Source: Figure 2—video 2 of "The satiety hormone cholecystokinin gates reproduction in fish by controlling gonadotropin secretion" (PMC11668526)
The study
The authors ask how the brain controls the two gonadotroph types of the fish pituitary, LH cells and FSH cells, using receptor mutants, calcium imaging and hormone measurements.

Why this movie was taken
It records spontaneous activity, with no stimulus applied, in a living adult transgenic zebrafish. Both LH and FSH cells express the red calcium indicator RCaMP2 (brighter when calcium rises); FSH cells also carry GFP, which does not appear as a separate channel here. The fish was anaesthetised and immobilised, its pituitary exposed from the ventral side and imaged by two-photon microscopy, with water flowing over the gills. There is one panel in false colour, apparently indicator brightness from dark blue (low) to yellow-white (high); no colour key is given. The printed clock (min:sec) runs from 00:01 to 02:44, about 1.25 s per frame in this file; the caption instead gives 2500 frames at 4 Hz, so the file may be shortened or subsampled. No scale bar is visible. Cell types cannot be told apart from the colours.

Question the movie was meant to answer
Does calcium change in these cells without stimulation, and if so where, when, for how long, and how coordinated is it between cells?

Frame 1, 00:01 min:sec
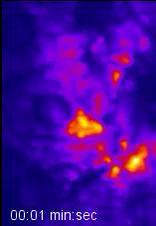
The gonadotrophs of a living zebrafish pituitary are at work here with their brain and blood connections left in place. In fish, LH and FSH are made by separate cells, and hypothalamic axons enter the gland. In zebrafish only a few LH cells are touched by GnRH3 terminals, while FSH cells lie closer to terminals and vessels [PMC4815020]; in medaka, cholecystokinin drives FSH cells [PMC11211334]. Receptor activation, or the cell's own electrical firing, raises cytosolic calcium through membrane channels and internal stores, and large calcium rises drive fusion of hormone granules. RCaMP2 reports the calcium, not secretion; in mammalian gonadotrophs spontaneous rises are too small to release much hormone [PMC3786263]. With no stimulus given, the recording asks whether these cells generate calcium rises on their own or under ongoing brain input, and whether they do so singly or together. In tilapia, gap junctions couple LH cells and coordinate LH release [PMC4815020].

At this first moment the signal is very uneven: two compact groups of probably several touching cells are brightest, a few small, probably single cells glow nearby, and a broad neighbouring territory is dim. The darkest gaps are probably unlabelled endocrine cells or vessels. The bright groups may hold high calcium, but more indicator, tighter packing or better focus would look the same, so only change over time will show which cells are active. LH and FSH cells cannot be distinguished here.

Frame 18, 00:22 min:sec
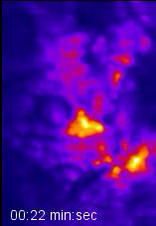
Individual gonadotrophs raise and lower their calcium without any stimulus, mostly on their own schedules. A small cell next to the other bright group is brightest near 00:05, then fades. The elongated cell beside the central group peaks around 00:11-00:15 and is almost back to its starting level by 00:22. The blunt end of the central group brightens briefly by 00:04, with a faint process just beyond it, then rises again from about 00:12 to a peak near 00:18 together with a spot at the group's base. In the dim territory one cell gives a small pulse between about 00:15 and 00:22. Much of the central group changes little.

Because some cells rise while others fall, a shift in focus is an unlikely sole cause. Episodes of about ten seconds probably reflect runs of electrical firing with calcium entry, perhaps aided by store release, then clearance by pumps; averaging could lengthen them. The blunt end and base rise together, so they could be coupled or parts of one cell, but no coupling synchronises the population here. The rest of the dim territory brightens slightly and gradually, which could be a weak shared calcium rise or tissue drift.

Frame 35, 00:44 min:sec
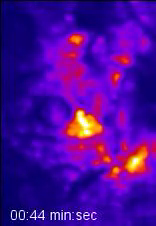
Cells within the central group now become active one after another, and a distant cell joins them. The blunt end, strong near 00:18, falls to its low level by about 00:31. The cell at the group's narrow end then rises sharply, half-way by 00:33, peaks around 00:36-00:38 and is already declining at 00:44. The shoulder between the two ends follows the narrow end by about two seconds, and the spot at the base by about nine. In the dim territory, the cell that pulsed weakly at 00:15-00:22 rises again from about 00:37 and peaks near 00:44, nearly four times more strongly, so at least some cells there are responsive rather than simply silent.

The staggered onsets could mean activity passing between touching cells through gap junctions or local signals, but independent firing would look similar from a single sequence. A steep rise with a decline over some ten seconds fits a burst of firing with calcium entry, perhaps with store release, then clearance; the peak nearly reaches the top of the display scale, so its true height and flatness are uncertain. The other bright group barely changes, which argues against a gland-wide surge of input or a general focus shift.

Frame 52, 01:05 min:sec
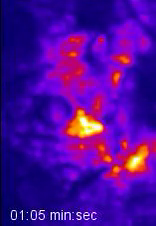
The gonadotrophs keep producing separate calcium episodes, and several now repeat. The elongated cell beside the central group starts to rise by 00:47, peaks around 00:51-00:54 and is nearly back down by 01:05, about 40 s after its first peak. This bout is larger and reaches nearer the group. Such recurrence suggests an excitable cell that recharges between bouts, although two events cannot establish a rhythm. A small cell at the edge of the dim territory jumps from near background to bright between 00:47 and 00:51, then fades over roughly ten seconds, which fits abrupt calcium entry or store release, then clearance by pumps, with indicator kinetics contributing. The small cell beside the other bright group also rises a second time, from about 00:55 to 01:05.

The elongated and edge cells peak nearly together although they lie far apart, which could reflect shared brain input or chance; most other cells do not join. Within the central group, the narrow end declines while the blunt end and the base rise again by 00:57 and stay high. The blunt end follows the elongated cell as it did after the first bout, with a lag of about seven seconds instead of three, so local spread is possible but unproved. The distant cell active at 00:44 fades. One distant elongated cell begins a slow climb.

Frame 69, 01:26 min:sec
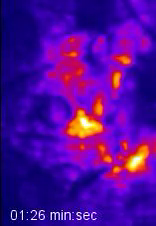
The elongated gonadotroph beside the central group fires a third time, strengthening the case for an excitable cell that recharges between bouts. Its main body stays low until 01:22, then brightens abruptly by 01:26, mostly at the end nearest the group. Its three rises begin about 38 s apart. A pacemaker-like cycle of calcium entry and recovery could produce this spacing, as could recurring brain input. The far end behaves differently: a spot there brightens alone from about 01:08 and weakens by 01:24. The third bout is also centred nearer the group than the first, so two or more overlapping cells, or separate compartments of one, may be contributing and the apparent rhythm could be a composite.

The blunt end of the central group stays high to about 01:10, then declines gradually, so it is out of phase with the elongated cell. Whether it rises again after this bout will test the suggested local spread. Farther away, one elongated cell and its process climb mostly between 01:06 and 01:21, then level; its neighbour brightens more slowly and steadily. Such slow rises suggest gradually increasing calcium entry, although depth drift could contribute. The small cells active earlier in the dim territory keep fading, and the margins of the other bright group brighten only slowly, so control still looks cell by cell.

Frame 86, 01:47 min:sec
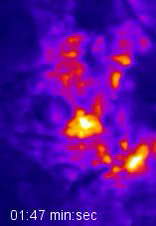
The elongated gonadotroph completes its third and strongest calcium episode, peaking at 01:30-01:34 and falling most of the way back by 01:47. Its three peaks are each about 40 s apart, which supports a recurring cycle of firing and recovery, either intrinsic or driven by regular input. As it declines, the facing shoulder of the central group brightens from about 01:37 and peaks near 01:44. The blunt end, which followed the two earlier bouts, does not rise this time. The elongated cell is thus followed by activity in the group, but not always in the same part, so the case for local spread is weak. A lag of over ten seconds is also slow for direct electrical coupling through gap junctions; a diffusible signal, slow calcium spread or independent cycles remain possible.

A small, previously dim cell nearby, separate from the group, jumps by 01:30 and has largely faded by 01:40, a briefer pulse near the elongated cell's peak. The dim-territory cell that was bright at 00:44 pulses again around 01:40-01:47. The small cell beside the other bright group climbs slowly to a third peak near 01:44. Of the two distant elongated cells, one has levelled while the other still brightens gradually. Any coordination remains local or partial.

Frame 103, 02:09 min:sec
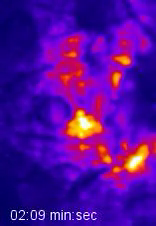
The gonadotroph population stays active without stimulation, but the elongated cell beside the central group now misses its expected turn. It remains low through 02:09, although the earlier spacing predicted a rise near 02:05 and a peak near 02:12. The bout is therefore late or skipped, so I would soften the earlier pacemaker idea: firing may recur only loosely, gated by channel recovery or fluctuating brain input.

Meanwhile, the central group's narrow end climbs again, half-way by 02:06, with no bout from the elongated cell just before it, as was also true of its rise at 00:33. This part of the group can evidently activate without that trigger, which weakens any idea that the elongated cell leads the whole cluster. A small cell beyond the group's base brightens modestly from about 01:54 to a peak near 02:06, while the small cell beside the other bright group fades. One small cell just beyond the distant elongated cells pulses briefly around 01:56-02:04. One of those elongated cells holds nearly steady while the other continues its slow climb, again arguing against a gland-wide drive.

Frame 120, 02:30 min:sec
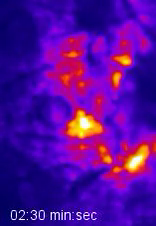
The central group produces another calcium episode while the elongated cell beside it stays quiet. The narrow end is already high, and the shoulder facing the elongated cell follows it by about six seconds, reaching its strongest level of the recording near 02:16. Both then decline, the shoulder more than half-way by 02:26. This repeats the order of 00:33-00:35, narrow end first and shoulder second, again without a preceding bout in the elongated cell; the shoulder's rise at 01:37 came after such a bout but without the narrow end. Spread between these two touching parts therefore looks possible, but the elongated cell is not a necessary trigger, and independent firing remains open.

The elongated cell has gone almost a minute since its last peak, so it did skip its expected turn near 02:12. Only a small spot at its end away from the group is brighter at 02:30, which could be a new bout starting or a second, overlapping cell.

The small cell beyond the group's base fades. In the dim territory, one spot brightens around 02:23-02:27 and is still raised at 02:30. The other bright group changes little, though its core is near the top of the display scale, and one distant elongated cell keeps brightening slowly, so activity remains local and largely unsynchronised.

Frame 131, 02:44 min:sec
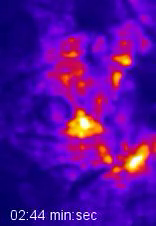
The gonadotrophs end the recording in a lull: no cell shows a clear new calcium episode. The central group's shoulder is still settling after its last rise, the dim-territory spot raised at 02:30 fades, and one distant elongated cell continues its slow climb. Spontaneous activity here is therefore intermittent, with no abrupt rise anywhere visible for at least ten seconds. The elongated cell beside the group has now gone about 70 s without a full bout. Its small spot at the far end is only marginally brighter at 02:44, too little to call an onset. If it kept its 40 s cycle and skipped one turn, its next peak would come near 02:52, so the recording stops too soon to tell a skipped beat from irregular firing.

The steadily bright cells may hold raised calcium or simply contain more indicator, and their cores are close to the top of the display scale, where further rises could be hidden. Taken together, the movie shows unstimulated calcium rises, mostly brief, asynchronous and confined to single cells or parts of a group, on top of slow brightening in many cells. It cannot say which are LH or FSH cells, whether brain input drives them, or whether hormone is released.

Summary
Gonadotrophs release LH or FSH when calcium rises enough in the cytosol, through channel opening during electrical firing or release from internal stores, often under hypothalamic peptides such as GnRH. RCaMP2 reports calcium, not secretion. In this unstimulated fish, with the gland still connected to the brain, calcium rose in separate episodes, mostly lasting about 7-25 s. The elongated cell beside the central group peaked near 00:11-00:15, 00:51-00:54 and 01:30-01:34, then skipped its expected turn near 02:12. Parts of the central group rose at different times: the blunt end near 00:18 and 01:04, the narrow end near 00:36 and 02:16, and the shoulder near 00:40, 01:44 and 02:16. A dim-territory cell pulsed near 00:19, 00:44 and 01:42, a small cell at that territory's edge near 00:52, and a small cell beside the other bright group near 00:05, 01:05 and 01:44. Much of the dim territory, the margins of the other bright group and two distant elongated cells brightened slowly; one of the latter nearly doubled its displayed signal and was still climbing late on. Abrupt activity ended in a lull by 02:44. Local firing and clearance, modulated by unseen brain input, would probably explain the brief episodes.

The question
Partly answered. Calcium clearly changes without stimulation: a dim-territory cell and the central group's narrow end are bright at 00:44 but not at 00:01, and the elongated cell is bright at 01:26 but low at 02:09. Rises occur in scattered single cells and parts of the central group, alongside slow climbs lasting a minute or more. Coordination is weak: neighbours often rise out of phase, and the near-coincidence around 00:51 was largely two cells. In another live fish of the same study, a large territory rich in LH cells brightened together, most of it within about 30 s; nothing like that happens here. This movie does not separate LH from FSH cells, so it cannot show whether one type is more active or better synchronised. It covers one fish, in one plane, under anaesthesia. The printed clock and the caption disagree on total length, so absolute durations rest on the clock.

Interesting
1. The elongated cell fired three times about 40 s apart, then skipped. Successive bouts were larger and centred nearer the central group, and its far end brightened alone near 01:08, so overlapping cells may contribute. It could be a loose intrinsic oscillator or receive intermittent brain input. Confidence is moderate for the recurrence and low for a rhythm. Longer recordings, repeated in isolated pituitaries or with GnRH receptors blocked, would separate these.

2. In the central group, the shoulder followed the narrow end by two to six seconds on both occasions that the narrow end fired, while the blunt end followed only the elongated cell's first two bouts. The first pairing could be spread through gap junctions, which couple LH cells in tilapia [PMC4815020], but the shoulder also rose alone near 01:40. Confidence is low. Faster volumetric imaging, single-cell photostimulation and gap-junction blockers could test coupling.

3. Many cells brightened slowly, some levelling after about 90 s and others continuing, while a small cell near the other bright group dimmed. Sideways movement was too small to explain this. Resting calcium may have risen in some cells, perhaps through weak tonic input or a response to preparation, but depth drift is quite possible. Confidence is low. A calcium-insensitive reference in the same cells, imaged in depth, would distinguish these.

